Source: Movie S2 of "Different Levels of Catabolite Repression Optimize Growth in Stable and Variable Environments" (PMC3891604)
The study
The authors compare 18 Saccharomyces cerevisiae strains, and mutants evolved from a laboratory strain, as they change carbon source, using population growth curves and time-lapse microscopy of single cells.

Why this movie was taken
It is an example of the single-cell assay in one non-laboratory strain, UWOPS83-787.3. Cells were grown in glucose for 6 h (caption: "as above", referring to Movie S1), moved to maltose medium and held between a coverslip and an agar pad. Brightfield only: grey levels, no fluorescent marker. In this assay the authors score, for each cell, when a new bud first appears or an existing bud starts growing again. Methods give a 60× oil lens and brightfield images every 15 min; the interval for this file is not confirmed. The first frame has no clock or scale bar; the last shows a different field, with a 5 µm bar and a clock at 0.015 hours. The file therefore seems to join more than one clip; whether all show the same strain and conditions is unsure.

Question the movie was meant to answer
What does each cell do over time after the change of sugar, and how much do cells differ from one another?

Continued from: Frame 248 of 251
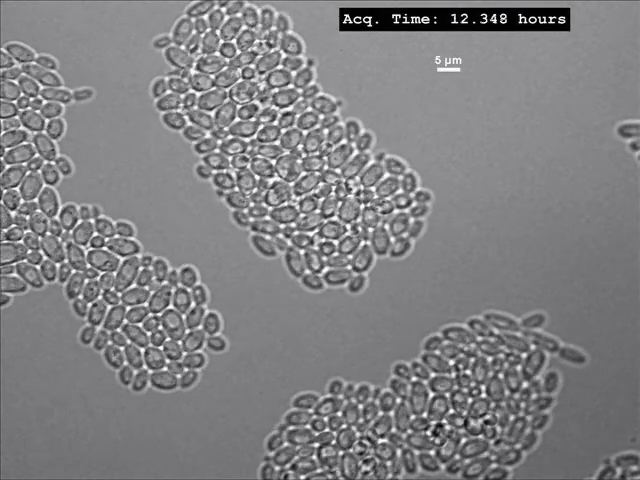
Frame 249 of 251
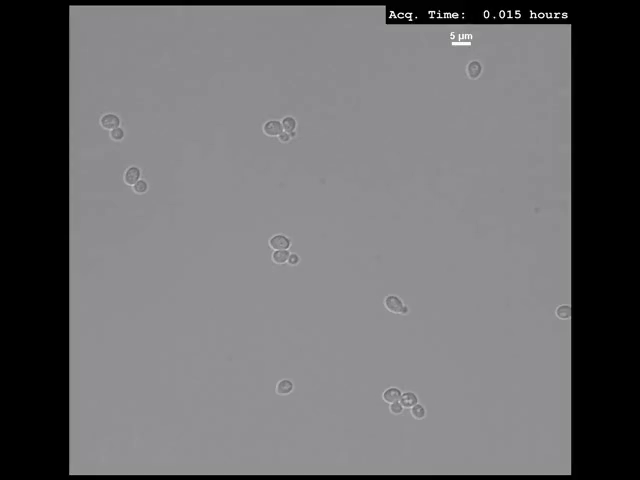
These yeast are a separate sparse population at the start of its own recording, so the colonies did not shrink or die. The clock restarts at 0.015 hours, and no cell can be traced from the previous clip. The cells do not match that clip's own opening field either, so this is not a return to its beginning. The population again enters at mixed cell-cycle stages: three single cells, one cut off by the field edge, show no bud and are probably in G1. One mother carries a bud about 1.5–2 µm across, and two pairs have large buds or small attached daughters of about 3–3.5 µm. Three clusters hold several bodies, suggesting recent divisions without dispersal.

By this clip's bar, the larger cells are about 5 µm long and rounder, against about 7 µm for the first clip's unbudded oval cells. Different strain, ploidy or nutrient history could explain that, if both bars are accurate. One moment cannot show whether these cells are growing or arrested.

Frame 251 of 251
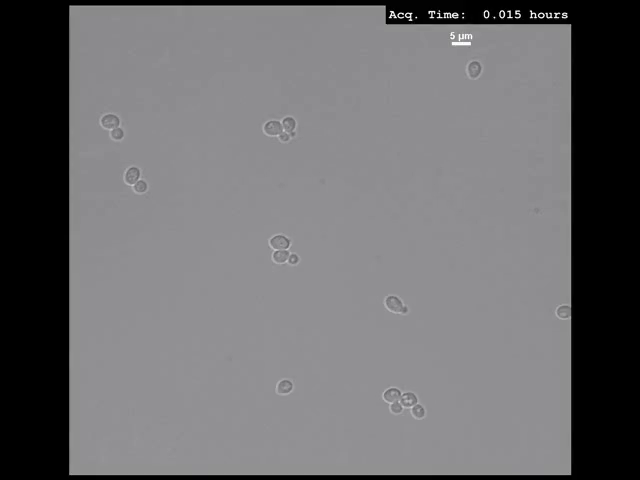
These yeast show no change in growth, budding or separation, and none could be expected: the clock still reads 0.015 hours, so this is the same moment held on screen. The mother's small bud, the paired cells and the clusters keep their size and arrangement, and the granules and vacuole-like compartments match too. The stillness therefore says nothing about arrest, lag or recovery in this second population.

These cells offer only a starting roster of mixed cell-cycle stages, and their response to the sugar change cannot be scored. The movie's evidence on timing comes from the first clip alone. There, every cell that could be followed resumed growth, already-budded cells mostly early and lone unbudded cells later. The two lone mothers' first full cycles were also longer, about 2.0 hours, before shortening. Whether those delays reflect uneven induction of maltose use or simply each cell's position in the cycle would need a matched glucose-to-glucose control or a MAL reporter.

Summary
Moving yeast from glucose to maltose should require release of MAL repression and production of the maltose permease and maltase; a bud then shows that carbon and ATP can support new wall and protein. In the first clip, imaged every 10 minutes, the two small-budded cells enlarged their buds within the first hour. New buds appeared at 0.35 and 0.85 hours in touching pairs, at about 1.35 and 1.52 hours on the lone cells, and near 2.2 hours in the slowest pair. Covered area then doubled in about 1.8–1.9 hours until about 6.35 hours. Daughters generally budded later than mothers, as expected if they need more G1 growth. Microcolonies merged from about 4.7 hours. From about 6.4 hours their spread slowed steadily: area doubling time was about 2.6 hours by 6.85, 4 hours by 8.2, 6 hours by 9.5 and 10 hours at the end, while edge cells kept budding. Frames 249–251 show a different population at one held moment, with no response to score.

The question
The movie answers this partly. Every starting cell I could follow in the first clip resumed or began bud growth, and none arrested permanently (frames 1–77). By contrast, in the paper's Movie S1 the laboratory strain shows almost no growth for about 8 hours on its clock, and some cells none by 20.5 hours. Here cells differed mainly in timing: already-budded cells grew early, while first new buds were spread over about two hours (frames 22, 39 and 45). That is about one budding interval of the early mothers, so cycle stage alone could produce much of it. In laboratory-strain experiments, budding state at the switch explained under 4% of the variation in lag (PMC6211830), but those lags were far longer. The movie cannot separate cycle stage from metabolic adaptation. Partners in touching pairs could not always be told apart, the delay between sugar change and clock zero is unknown, few cells are in view, and the clip's strain and medium are unconfirmed. Frames 249–251 add only starting stages.

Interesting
First, three separate colonies of different size slowed together from about 6.4 hours (frames 137–216), before overlap was obvious. Mothers and daughters at the free edge later took about 3 hours between buds, against 1.2–2.0 hours for early mothers and 2.0–2.7 for daughters. I am confident of the slowing in the visible layer, but not of its cause: falling sugar or oxygen, light exposure, pressure and growth out of the layer all remain possible. Fresh medium by perfusion, fewer exposures and z-stacks would separate these.

Second, one edge cell made a slender bud that reached about 8.5 µm, then budded again at its far tip nearly in step with its mother (frames 164–248). This resembles filamentous growth with prolonged G2. I am confident of the shape but less so of the interpretation, since cycles were slow generally by then; bud-scar staining, a septin or nuclear marker, and swe1 or flo11 deletion would test it. Compact dark bodies inside crowded colonies from 7.68 hours could be dying cells or buds growing vertically; propidium iodide would help.

Third, the two lone mothers started late and also took about 2.0 hours to their second bud, against 1.3–1.5 for two early mothers; one then shortened to about 1.3 hours, the other only by 6.85 hours (frames 77–137). Lag may therefore fade gradually rather than end at once, but two lineages are few. Many lineages with a MAL reporter and a Whi5 marker, alongside a glucose-to-glucose control, would show whether induction or cycle stage sets the delay.

